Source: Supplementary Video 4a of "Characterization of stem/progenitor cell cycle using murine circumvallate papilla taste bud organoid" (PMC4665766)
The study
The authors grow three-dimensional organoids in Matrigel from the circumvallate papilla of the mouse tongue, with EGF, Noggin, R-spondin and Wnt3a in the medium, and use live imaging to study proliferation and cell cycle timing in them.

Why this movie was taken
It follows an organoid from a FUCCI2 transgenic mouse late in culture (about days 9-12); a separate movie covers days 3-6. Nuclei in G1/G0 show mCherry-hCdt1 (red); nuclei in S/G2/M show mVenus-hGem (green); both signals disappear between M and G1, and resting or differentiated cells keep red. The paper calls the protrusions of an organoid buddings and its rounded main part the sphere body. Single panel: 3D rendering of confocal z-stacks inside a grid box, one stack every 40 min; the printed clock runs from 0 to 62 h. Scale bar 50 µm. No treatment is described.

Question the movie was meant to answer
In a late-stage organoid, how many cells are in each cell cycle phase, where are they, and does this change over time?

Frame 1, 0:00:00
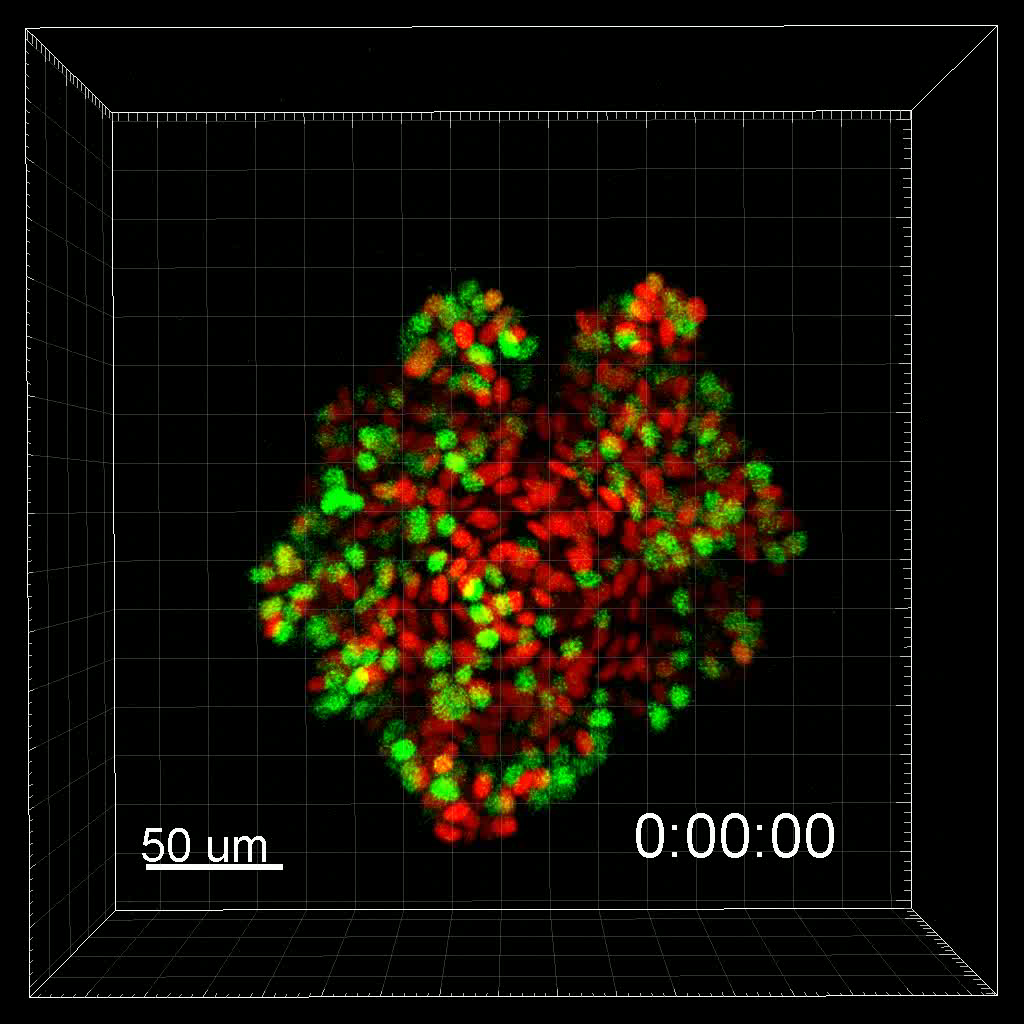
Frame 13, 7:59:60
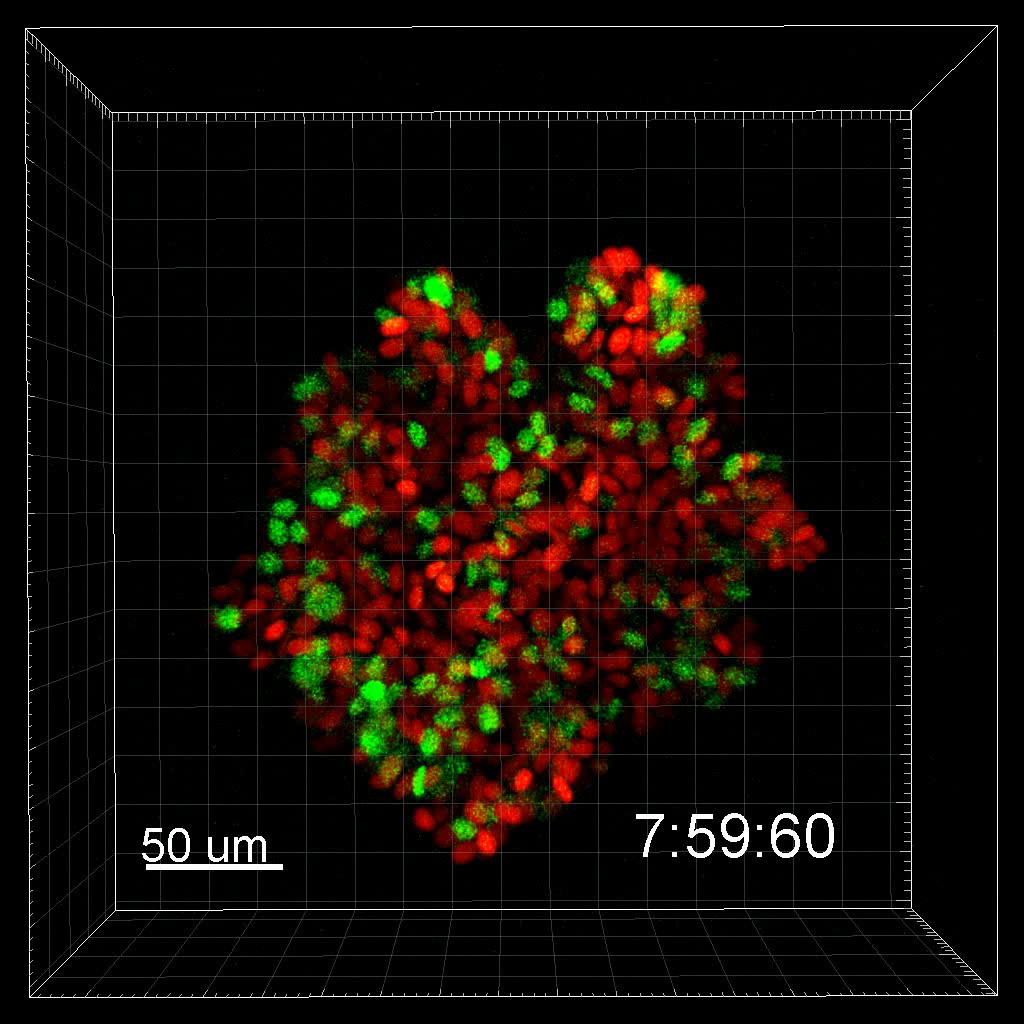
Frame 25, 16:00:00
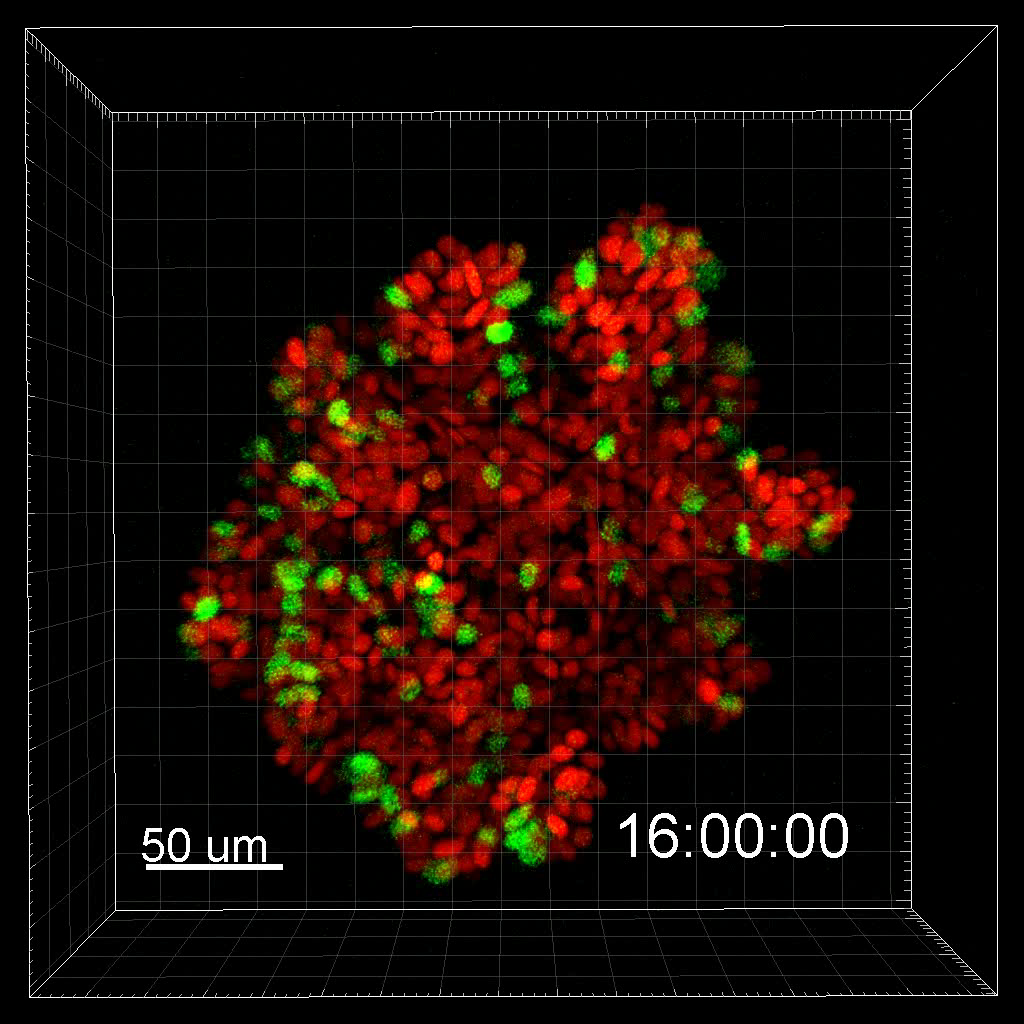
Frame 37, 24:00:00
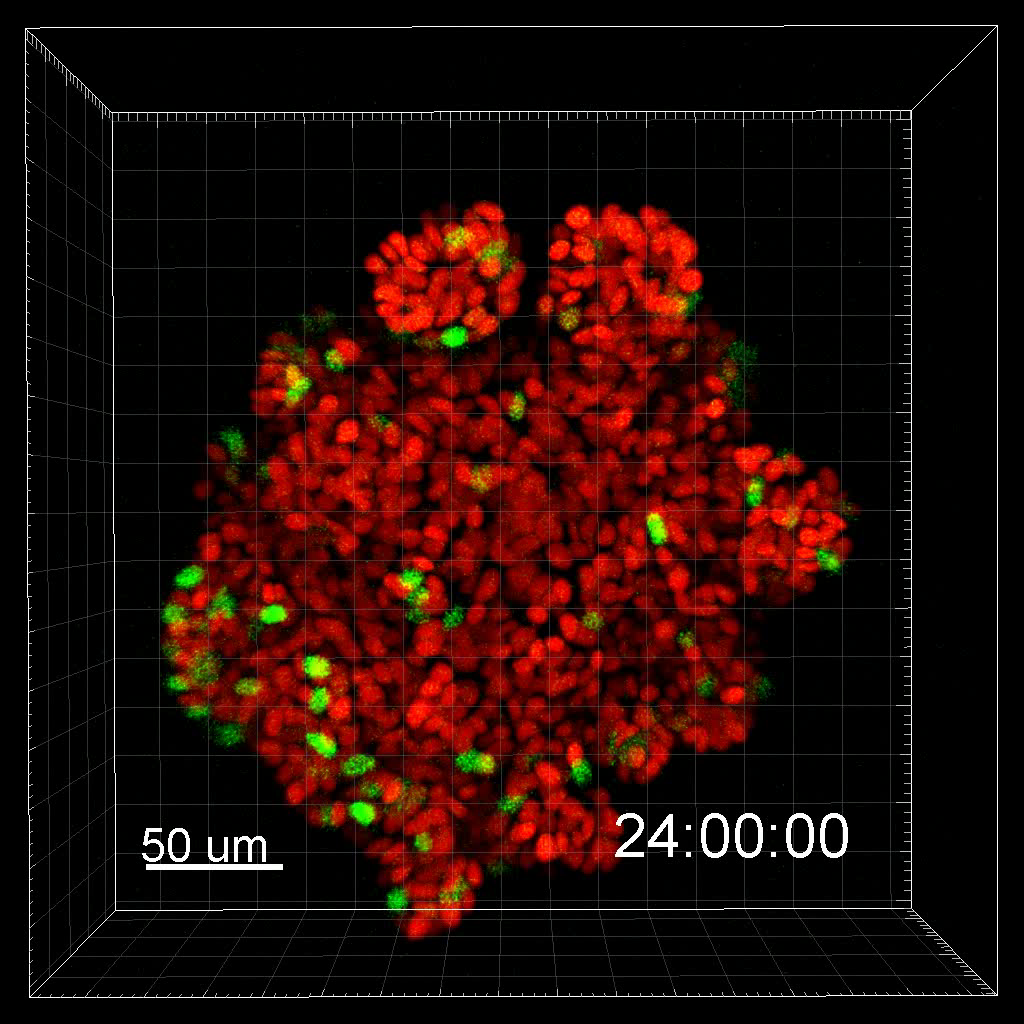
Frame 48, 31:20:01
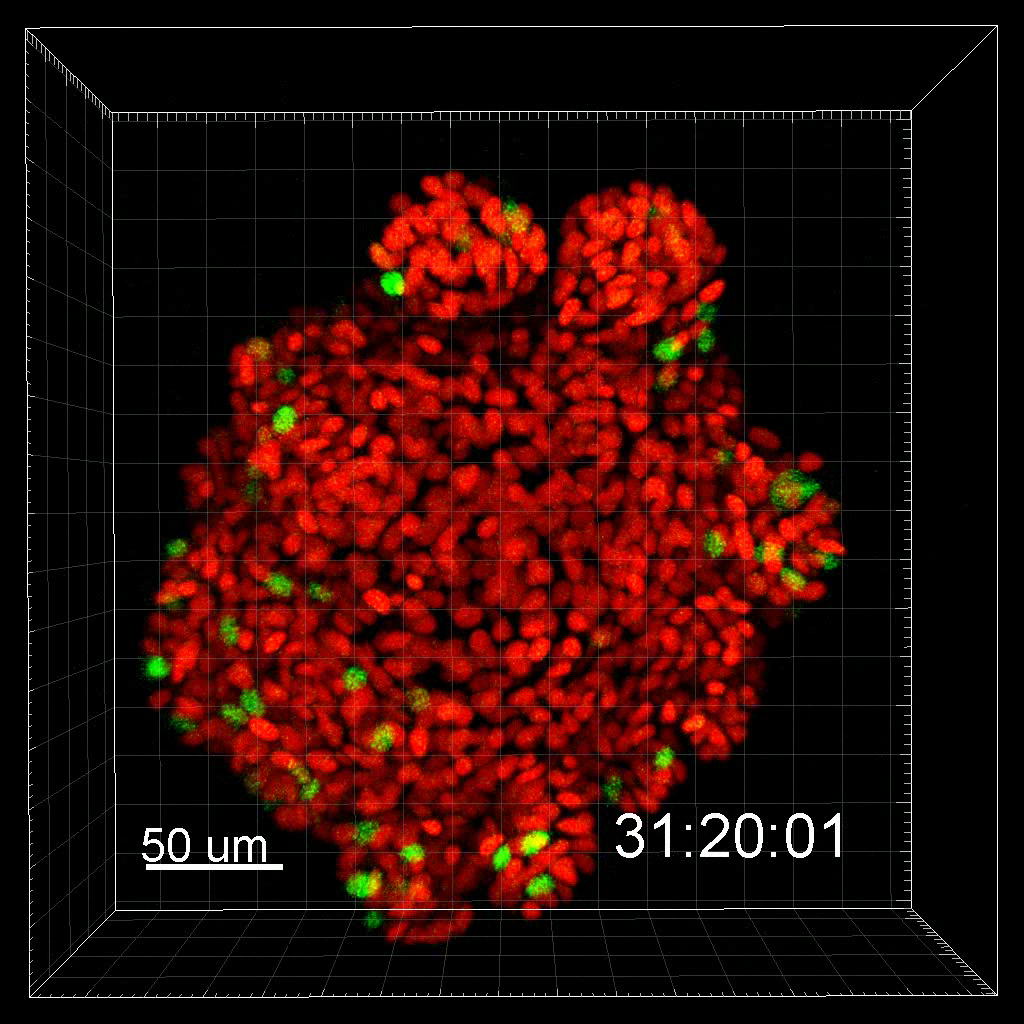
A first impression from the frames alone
Neighbouring cells enter and leave S/G2/M in local waves. Seen: hGem brightens along the left flank at about 2-4 h and much of it is lost by 8 h. The right budding tip is almost all hCdt1 at 10 h. The upper right budding is nearly all hCdt1 at 24 h, gains hGem at about 36-42 h and empties by about 46 h. Three adjacent body cells become diffuse and vanish within about 80 min near 45-46 h. Inference: different sites peak at different hours, so one medium change cannot explain every wave. Shared ancestry or local signalling between neighbours is more likely for the later ones, while handling before imaging could explain the first.

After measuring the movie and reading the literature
Organoid division wave is global, not local
In this one mouse taste organoid the first burst of dividing cells rose and fell in all eight regions at about the same time, and afterwards neighbouring cells divided together no more often than chance would give, despite one striking trio.

The events the first reader listed are mostly in the pixels, but they are not local waves.

The first is a wave of the whole organoid. All 8 of 8 sectors peak between 0.7 and 5.3 h and are below half by 6.7-11.3 h. The left flank falls to half in the same frame as the bottom and right sectors, and sectors correlate at 0.72-0.96. The paper plots this rise and fall in Fig 5f. The red right bud at 10 h belongs to it.

The upper right bud does empty, refill and empty: 2 bright green nuclei at 24 h, 8 at 40 h, 0 at 45 h. Some nuclei change colour in place. But eight cells is few, and independently cycling cells often give swings as large, whether the green phase lasts 5.7 h as the text says or about 8 h as Fig 6d plots.

The three body cells are striking: 3 of 3 compact in frame 69, diffuse in frame 70, gone in frame 71, as dividing cells look in Supp Fig 7. They lie 23-34 µm apart, and the third turned green about 4 h after the other two. So they left together without entering together. One such event in 94 frames needs a test. With one event per nucleus, 176 losses after frame 25 include all three cells, yet pairs 15-40 µm apart within one frame number 58 against 60.3 expected. Making 10% of events synchronous was detected in 25 of 25 runs; 5% was often missed at 20-40 µm.

Against this reading, some unadjusted short-range tests lean positive: over the whole movie 8-12 µm gives 12 pairs against 5.8 (p=0.018), which vanishes under a stricter removal of double counts, when 15-20 µm gives p=0.05. An earlier large excess within 15 µm was double counting. The early organoid (n=36) shows none after correction.

What remains is ordinary: a culture partly in phase at the start and less so later, as the paper says. That bud, neck and body cells cycling at about 12, 20 and 33 h cause the loss of phase is inference. Whether handling, medium or a clock set the first wave is untested; no medium log exists. All this is one late organoid. Synchrony of nearly touching sisters, expected from gut organoids (PMC9708068), needs raw stacks or clonal labels.

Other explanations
1. Shared ancestry (sisters divide together). Expected in general: sister cycle lengths correlate at R=0.80 in gut organoids (PMC9708068). The two bright trio cells, entering about 1 h apart, would fit. Against: the third enters about 4 h later; no excess after frame 25 at 12-40 µm. Could act on pairs closer than about 12 µm, or in fewer than about 5% of events. About 10% that it shapes what was seen. Lineage not testable: FUCCI loses cells between M and G1.
2. Local signalling between neighbours: predicts excess at 15-40 µm; 58 vs 60.3 pairs within one frame. About 3%.
3. Handling, medium change or a circadian clock as cause of the first, global wave. Medium is replaced every 4 days, no log given; the authors favour the clock. Not separable here.
4. Viewing artefact: cells circle in the buds (Fig 7a) and leave the visible half. May add to bud swings, not measured; not the whole of it, since nuclei change colour in place.
5. Red hiding green in the overlay, or repeated frames: rejected (green channel alone; no repeated frames). Bleaching does not explain green rising again.

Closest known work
Nearest opened: PMC4665766 (source): same organoid; reports the organoid-wide rise and fall, weaker synchrony late and position-dependent cycle length. Left over: only the negative neighbour test and the regional time courses. 
PMC9708068 (opened, passages): lineages in mouse gut organoids; sister cycle durations correlate at R=0.80 and sisters share the decision to divide. Same: the ordinary route to sister-scale synchrony. Differs: gut crypt, lineages known; I find no neighbour synchrony. 
PMC8933001 (abstract only): a true neighbour-to-neighbour mitotic wave in fly sensory precursors; an ordered sequence was not seen or tested here. 
PMC4142732 (abstract only): circadian rhythms in gut organoids.

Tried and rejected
Track-end and onset tests; their at-risk null is unsafe for lags above 0, since one nucleus can be drawn in successive frames, so only lag 0 is used. The first version returned no output. Strict track-based mitosis caller: missed the trio. Frame-based caller: finds it, but gave a huge excess within 15 µm (38 vs 8.5 pairs); keeping one event per nucleus removed it, so it was double counting. The corrected caller still includes losses that are not confirmed mitoses. The bottom sector's bumps near 3, 18, 30 and 46 h were not tested.

